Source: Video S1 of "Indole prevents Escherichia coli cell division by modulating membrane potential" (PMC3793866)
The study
The authors study how indole, a small signalling molecule made by many bacteria, acts on Escherichia coli cell division and on the cell membrane. They use live microscopy of fluorescently tagged division proteins, electrical recordings from artificial lipid bilayers, and flow cytometry.

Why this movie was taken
It is the indole-free control for movies of cells on 5 mM indole. The cells are E. coli BW25113 ΔtnaA (lacking tryptophanase, the enzyme that makes indole), taken from a culture growing exponentially at 37 °C and immobilised on a thin agarose film without indole. They carry plasmid pFX9, which expresses GFP-MinD together with MinE. Green shows GFP-MinD; MinE is not labelled. MinD is part of the Min system, which helps choose the site of division. Single panel, fluorescence only; several cells are in view, some cut by the frame edge. 76 frames cover 261.2 s of real time, about 3.5 s apart. No clock is printed. Scale bar 5 µm.

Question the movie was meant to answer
Without indole, where is GFP-MinD within each cell, and does its distribution change over time, and if so how?

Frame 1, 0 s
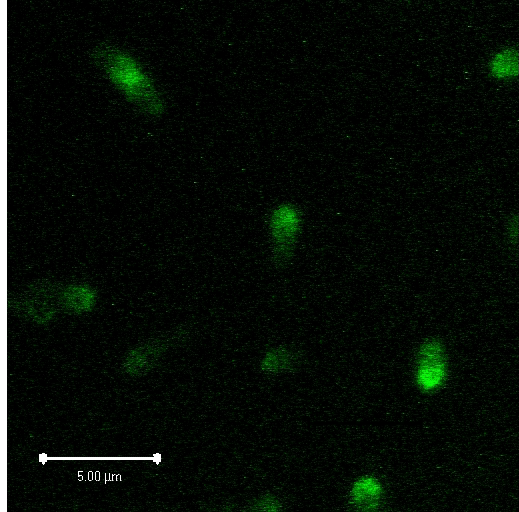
In these *E. coli* cells, MinD is the membrane-binding ATPase of the Min system. From other work, MinD-ATP dimerises and inserts amphipathic helices into the inner membrane, where it recruits MinC, an inhibitor of FtsZ assembly. MinE then stimulates ATP hydrolysis and releases MinD, which must exchange its nucleotide before rebinding, usually at the opposite pole. The resulting pole-to-pole oscillation, typically with a period of tens of seconds to about a minute, keeps time-averaged MinC lowest at midcell, so the FtsZ ring forms there. Because the cycle depends on membrane binding, it could be sensitive to a molecule that acts on the membrane. With no tryptophanase and no added indole, these cells provide the baseline.

At this instant MinD is unevenly distributed in most cells. In the central cell and the short, bright cell below and to its right, GFP-MinD is concentrated in one polar half and fades toward the other, as expected for a polar zone. The long cell at upper left instead has its strongest signal near the middle, perhaps MinD caught in transit or a different pattern. Cells differ in brightness, probably through plasmid expression or focus. One frame cannot distinguish oscillation from fixed polar accumulation; the test is whether MinD switches poles.

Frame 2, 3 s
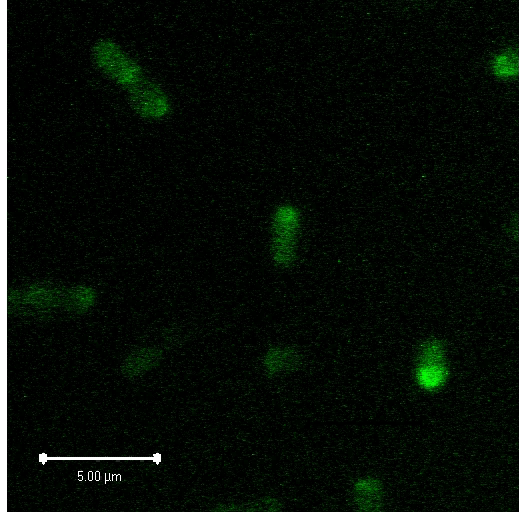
MinD is leaving its first positions in several cells and spreading into regions that held little of it one frame ago, so the uneven pattern is not a fixed deposit. In the central cell, the bright polar half has dimmed while GFP-MinD has risen in the opposite half, leaving only a mild bias toward the original pole. This is what MinE-stimulated release from the old polar zone, followed by rebinding at the far end, would produce. Cytoplasmic MinD can probably diffuse across a cell this short in about a second, so hydrolysis, nucleotide exchange and rebinding likely set the pace.

In the long upper-left cell, the central concentration has dispersed toward both poles, but not evenly. The half facing the central cell has already gathered MinD at its pole, leaving a poor stretch just beyond midcell, while the other half is still filled from midcell to its pole. This could be a midcell-to-poles pattern with one half ahead, or a cell beginning to constrict.

The short bright cell instead keeps its MinD at the same pole, more tightly confined, so cells are not in step. A full pole switch is not yet shown.

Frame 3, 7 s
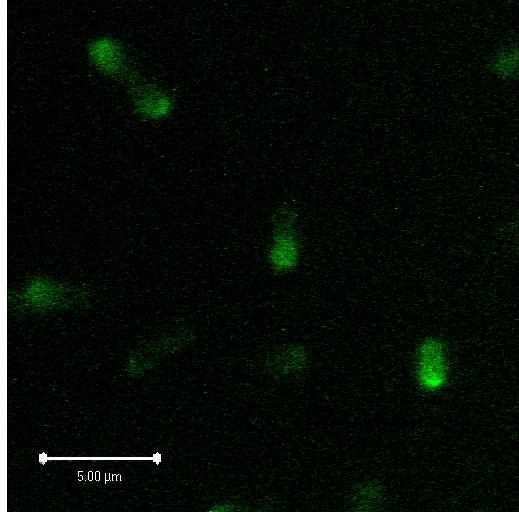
MinD has now completed a pole switch in the central cell. The pole that held most of it at 0 s keeps only a faint rim, probably residual membrane-bound MinD, while a new polar zone fills the opposite half. The handover took about 7 s, but a full period needs the return trip.

The short bright cell is at an earlier stage. Its polar zone has shrunk to a narrow cap at the very pole while GFP-MinD rises throughout the other half. Retreat toward the pole fits MinE stripping MinD from the zone's medial edge, as described in other work, though MinE is unseen here.

In the long upper-left cell, MinD has cleared from the middle and gathered at both ends, supporting the midcell-to-poles pattern. The narrow middle could mean a constricting cell whose halves oscillate as mirror images, but low MinD there could also make it look narrow.

The left-edge cell's MinD has also left its visible pole for a zone further in.

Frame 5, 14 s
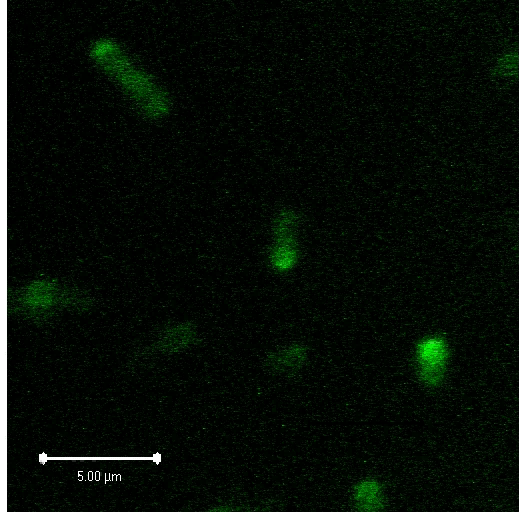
MinD has now switched poles in the short bright cell too, through a slow retreat followed by a fast handover. The tight cap still present at 7 s was gone by 10 s, when GFP-MinD already filled the opposite half, where it remains. As the last of the old zone is released, the freed MinD probably rebinds cooperatively at the far end, where little MinE is expected.

The central cell is entering the same sequence in reverse. Its newer zone has shrunk toward its pole while MinD rises in the half it left earlier, so the return trip has begun but is incomplete.

In the long upper-left cell, MinD is refilling the middle as both polar zones decline, with a cap lingering at one end. This favours alternation between midcell and poles. MinD depletion probably explains much of the earlier waist, but not clearly all of it: with MinD back in the middle the cell still measures about 0.9 µm across there against about 1.0 µm on either side. That difference is near the resolution limit, so a partial constriction remains possible. The faint cell below the left-edge cell has also moved its MinD to the other end.

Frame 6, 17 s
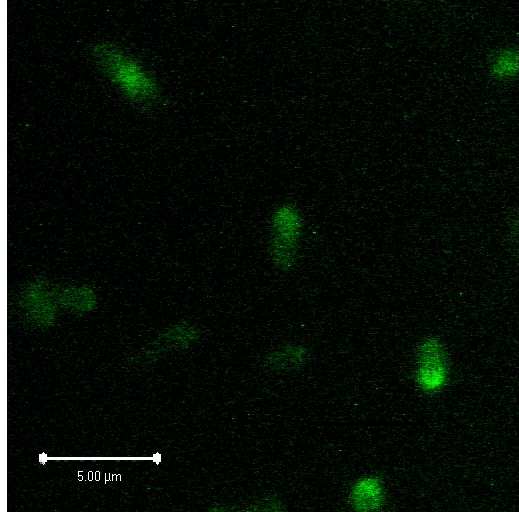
MinD has returned to its starting pole in both short cells, showing that the redistribution is a repeating oscillation. In the central cell, GFP-MinD has left the shrinking zone seen at 14 s and is again strongest in the half it held at 0 s, though some still extends along the cell. The short bright cell has reversed within one frame interval, concentrating at its original pole while the opposite half dims. Its stay at the far end lasted only about 7 s, so the full cycle is probably 15-20 s, provisional at this sampling rate.

The long upper-left cell has brought MinD back to midcell and depleted both ends, repeating its 0 s pattern. This supports alternation between midcell and poles, with the middle acting as a shared zone for two mirror-image halves.

The left-edge cell's visible end has refilled, but a dim boundary separates it from the inner signal, so this may be a constricting cell or two touching cells.

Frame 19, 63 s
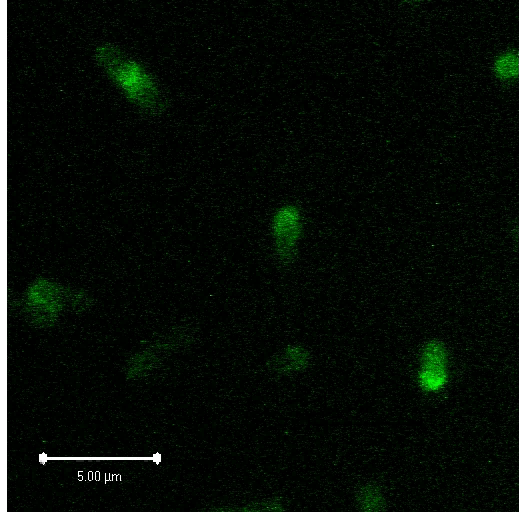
The Min oscillator is still running at 63 s without obvious slowing, as expected if MinE-driven release and membrane rebinding of MinD are in steady balance. In the latest cycle, the central cell's MinD filled the far half by 52 s, spread along the cell at 59 s and is now back at its earlier pole. Its returns to that pole at about 16, 37 and 59 s give a period of about 21-22 s. The short bright cell is quicker, at 18-20 s per cycle. It has held its far zone for about 8-9 s and its original zone for about 10-11 s, a small difference that this sampling cannot establish.

The long upper-left cell still alternates between midcell and poles, but its halves are only loosely synchronised: after both poles were loaded at 52 s, the pole facing the central cell emptied before the other and MinD regathered at midcell. The same half also switched 1-3 s ahead in the first 30 s and is now 3-4 s ahead, so it leads from the start rather than by chance in one cycle.

MinD in the left-edge object has again moved inward from the visible end. A fainter patch to one side of the inner zone does not follow the same timing, so a second, touching cell remains possible.

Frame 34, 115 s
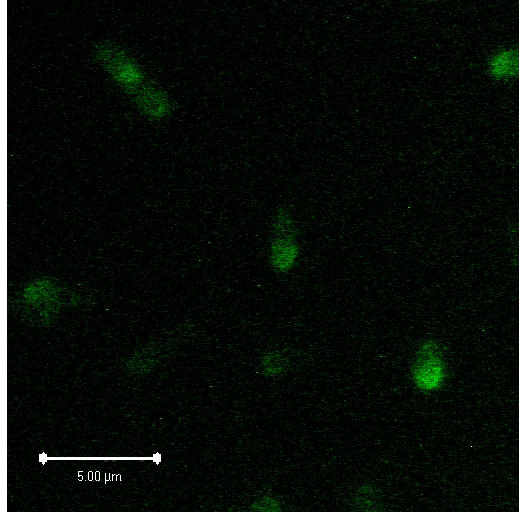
The Min oscillator has kept its pace for nearly two minutes, so release and rebinding of MinD appear close to a stable limit cycle. In the central cell, GFP-MinD filled the far half by 94-98 s, crossed to its original pole by 104 s, spread along the cell at 111 s and has now returned to the far half. Its crossings to the far half at about 70, 92 and 112 s give about 21 s per cycle, as before. The short bright cell's matching crossings, at 75, 93 and 112 s, give about 19 s.

The two cells now switch in the same frames, whereas at other times they differed. Each cell probably runs its own clock, the faster short cell having caught up with the central one. The short cell's far zone formed at 104 s and was still fading at 111 s, so its two dwell times look equal.

The long cell still alternates between poles and midcell. The pole that emptied first is also refilling first, so one half continues to lead the other by 3-5 s, without breaking the shared pattern.

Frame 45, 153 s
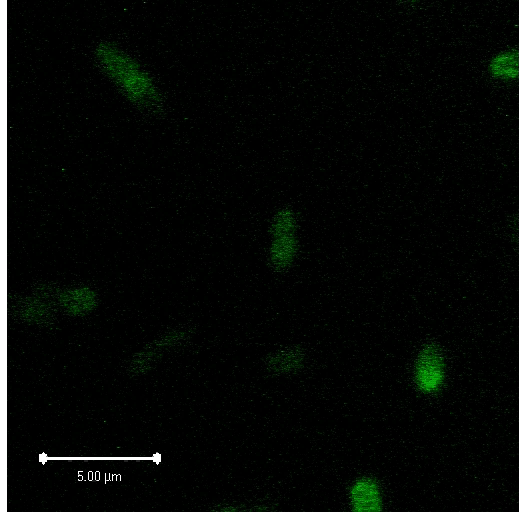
The Min oscillator is in the same regime after two and a half minutes, so MinD's binding and release remain balanced in indole-free cells. In the short bright cell, GFP-MinD narrowed to a cap at its original pole by 139 s, held the far half at 143-146 s, spread at 150 s and is again concentrated at its original pole, still within an 18-19 s cycle.

The central cell now trails by about one frame: its MinD crossed just after the short cell's near 143 s and is only now spread between halves. The two switched together at 115 s, so this supports separate clocks, with the central cell's the slower, although the lag is close to the sampling limit.

In the long cell, the half that led at 115 s still leads: its pole loaded first at 139 s and emptied first by 150 s, while MinD lingers in the other half and regathers at midcell. The lead is now 4-5 s against 1-3 s in the first half minute, so it is not random slippage and is, if anything, growing.

MinD in the left-edge object returns to its visible end as the main inner zone falls, a reciprocal exchange with a 26-27 s period that marks one cell, the dim boundary being its middle. The patch beside the inner zone alternates instead with signal at the frame edge, about every 23 s. Two unequal clocks point to a second cell touching or overlapping the first.

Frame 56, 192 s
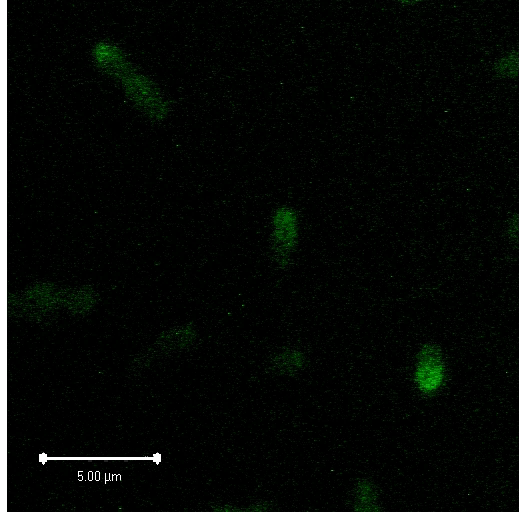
The Min oscillator still runs in the same regime after more than three minutes without indole, with MinD neither locking onto a pole nor spreading permanently through any clearly visible cell. The short bright cell repeated its 139-153 s sequence almost frame for frame: GFP-MinD was at its original pole at 174-178 s, held the far zone at 181-185 s, spread at 188 s and is now back. Two cycles in about 38 s give a period near 19 s.

The central cell has fallen further behind. Its MinD spread at 185 s on the way to the pole that the short cell's MinD had reached about 7 s earlier; at the matching switch near 143 s it was only 2-3 s late. The two cells now hold MinD at opposite-facing ends, as a slower, 21-22 s clock in the central cell would produce.

In the long cell, the same half still leads, now by 5-6 s: its pole loaded first at 181 s, and its MinD is already spreading toward midcell while the other pole keeps a cap. A lead that widens slowly suggests two halves with slightly different periods and little coupling, as a closing septum would leave, though no septum is labelled.

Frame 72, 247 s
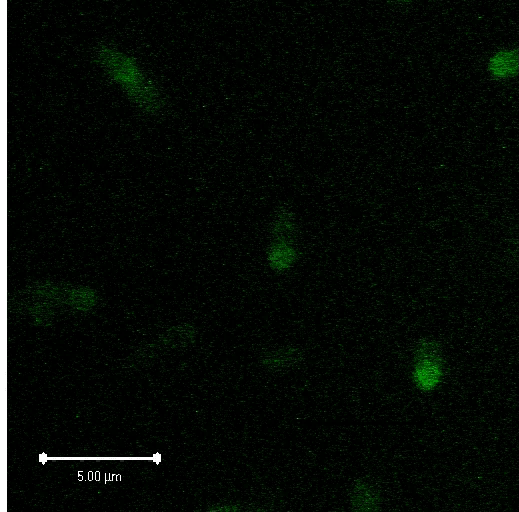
The Min oscillator still cycles after more than four minutes without indole, so MinD's binding, release and rebinding remain balanced. In the short bright cell, GFP-MinD spread at 233 s, held the far zone at 237-240 s, spread again at 244 s and is back at its original pole. Counting from its return at 192 s, three cycles in about 54 s give a period near 18 s.

The central cell held MinD at the end opposite to the short cell's at 192 s, but both now load the same-facing end after crossing within about 2 s of each other. The slower central cell has been lapped by the short one, which supports separate clocks.

In the long cell, the same half leads, by about 6 s: its pole formed a cap first at 230 s and emptied first by 240 s, before MinD regathered at midcell. Each half nevertheless keeps a nearly constant share of the cell's MinD, whereas in the short cells each half repeatedly gains and loses about half of its share. Averaged over time, MinD is highest at midcell and lowest near the quarter positions, unlike the midcell minimum of the central cell. MinC that follows MinD would therefore permit division at the quarters, the middles of two future daughters.

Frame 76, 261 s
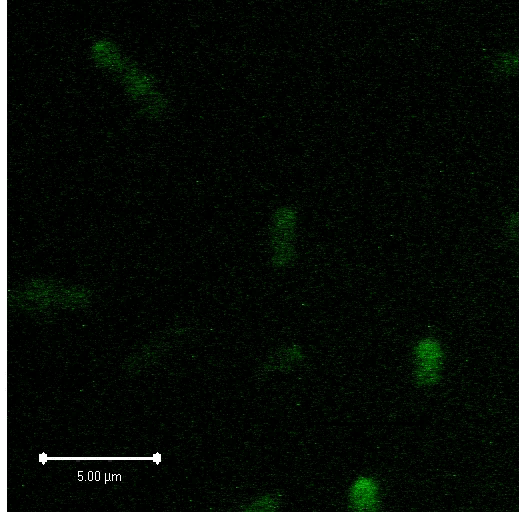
MinD makes another switch before the recording ends. In the central cell, GFP-MinD leaves its zone, spreads by 251 s, fills the opposite half at 254-258 s and is spreading again at 261 s. Its faint outline at 258 s hints at membrane binding. The short bright cell crosses with it, within a second, and is still biased toward its far half at 261 s. The two are in step again, as they were near 112 s; since then the short cell has completed one more cycle than the central cell.

In the long cell, the leading half's pole loads first, by 251 s; by 258 s both ends are loaded and midcell depleted. At 261 s the leading pole has largely emptied as MinD regathers at midcell, while the other keeps its cap. In the left-edge object, MinD of the cell with the visible end moves inward, then starts back, consistent with one cytoplasm between those two zones.

Without indole, then, MinD keeps oscillating for 261 s, at about 19 s per cycle in the short bright cell and 21 s in the central cell. Probably this keeps time-averaged MinC low at their midcells, but MinC and FtsZ are unseen here.

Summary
MinD oscillates because its membrane binding is continually built up and undone. From other work, MinD-ATP binds the inner membrane cooperatively, MinE triggers ATP hydrolysis and releases it, and MinD rebinds elsewhere after nucleotide exchange. GFP-MinD shows the result here, while MinE, MinC and FtsZ are unseen.

In the central cell, MinD was leaving its first polar zone by 3 s, filled the opposite half by 7 s and had largely returned by 17 s; it repeated this every 21 s or so. The short bright cell switched by 10 s and returned at 17 s. It made about 14 visits to each half in 261 s, or 19 s per cycle, with no slowing and no consistent difference in dwell time (9-10 s each). Because its clock is faster, it gained a full cycle on the central cell between 112 and 252 s. The long cell alternated between midcell (0, 17 and 63 s) and its poles (7 s) every 22-23 s. The half facing the central cell led from the start, by 1-3 s at first and about 6 s at the end. Signal in these three cells fell to about half, probably through bleaching, yet cycling continued to the end.

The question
The movie answers this clearly. Without indole, GFP-MinD occupies mainly one polar half at a time and repeatedly moves to the other. The central cell shows opposite zones at 0 and 7 s, then recovers its first pattern at 17 s. The short bright cell reverses between 0 and 14 s, and its kymograph alternates throughout 261 s. The long cell follows a midcell-to-poles version. Faint and cropped cells oscillate too, at roughly 22-30 s per cycle, though less precisely measured; the left-edge object is probably two touching cells, with periods near 27 and 23 s. Sampling every 3.5 s blurs handovers, and this control alone cannot show indole's effect or division-site placement.

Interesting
1. The long cell, about 4.3 µm in visible length, behaves like two nearly independent oscillators. Its halves differ slightly in period (about 22.5 and 22.8 s), each keeps a nearly constant share of MinD, and a shallow waist persists even when midcell is loaded. In dividing cells, a doubled pattern appears around septum closure (PMC4446092). This cell is probably late in division, or already two daughters, but the septum is unseen. Membrane staining, FtsZ labelling and photobleaching one half would test for constriction and shared cytoplasm.

2. Periods of 19-30 s are faster than the 40-120 s usually reported, and differ between cells on one film. Warmth could explain the general speed, since oscillations run four times faster at 40 °C than at 20 °C (PMC10369030); a differing MinE-to-MinD ratio from the plasmid could explain the spread. I am confident of the periods, not the causes. Varying induction and stage temperature, with immunoblots, would separate them.

3. The short bright cell keeps its period while GFP-MinD dims by half, suggesting that bleached MinD still cycles. This is likely, but protein loss is not excluded. Accumulated light slows MinD elsewhere (PMC2749335), yet no slowing is seen in this cell. Changing the light dose and comparing period with total MinD would test it, and would check whether illumination confounds comparisons with indole.

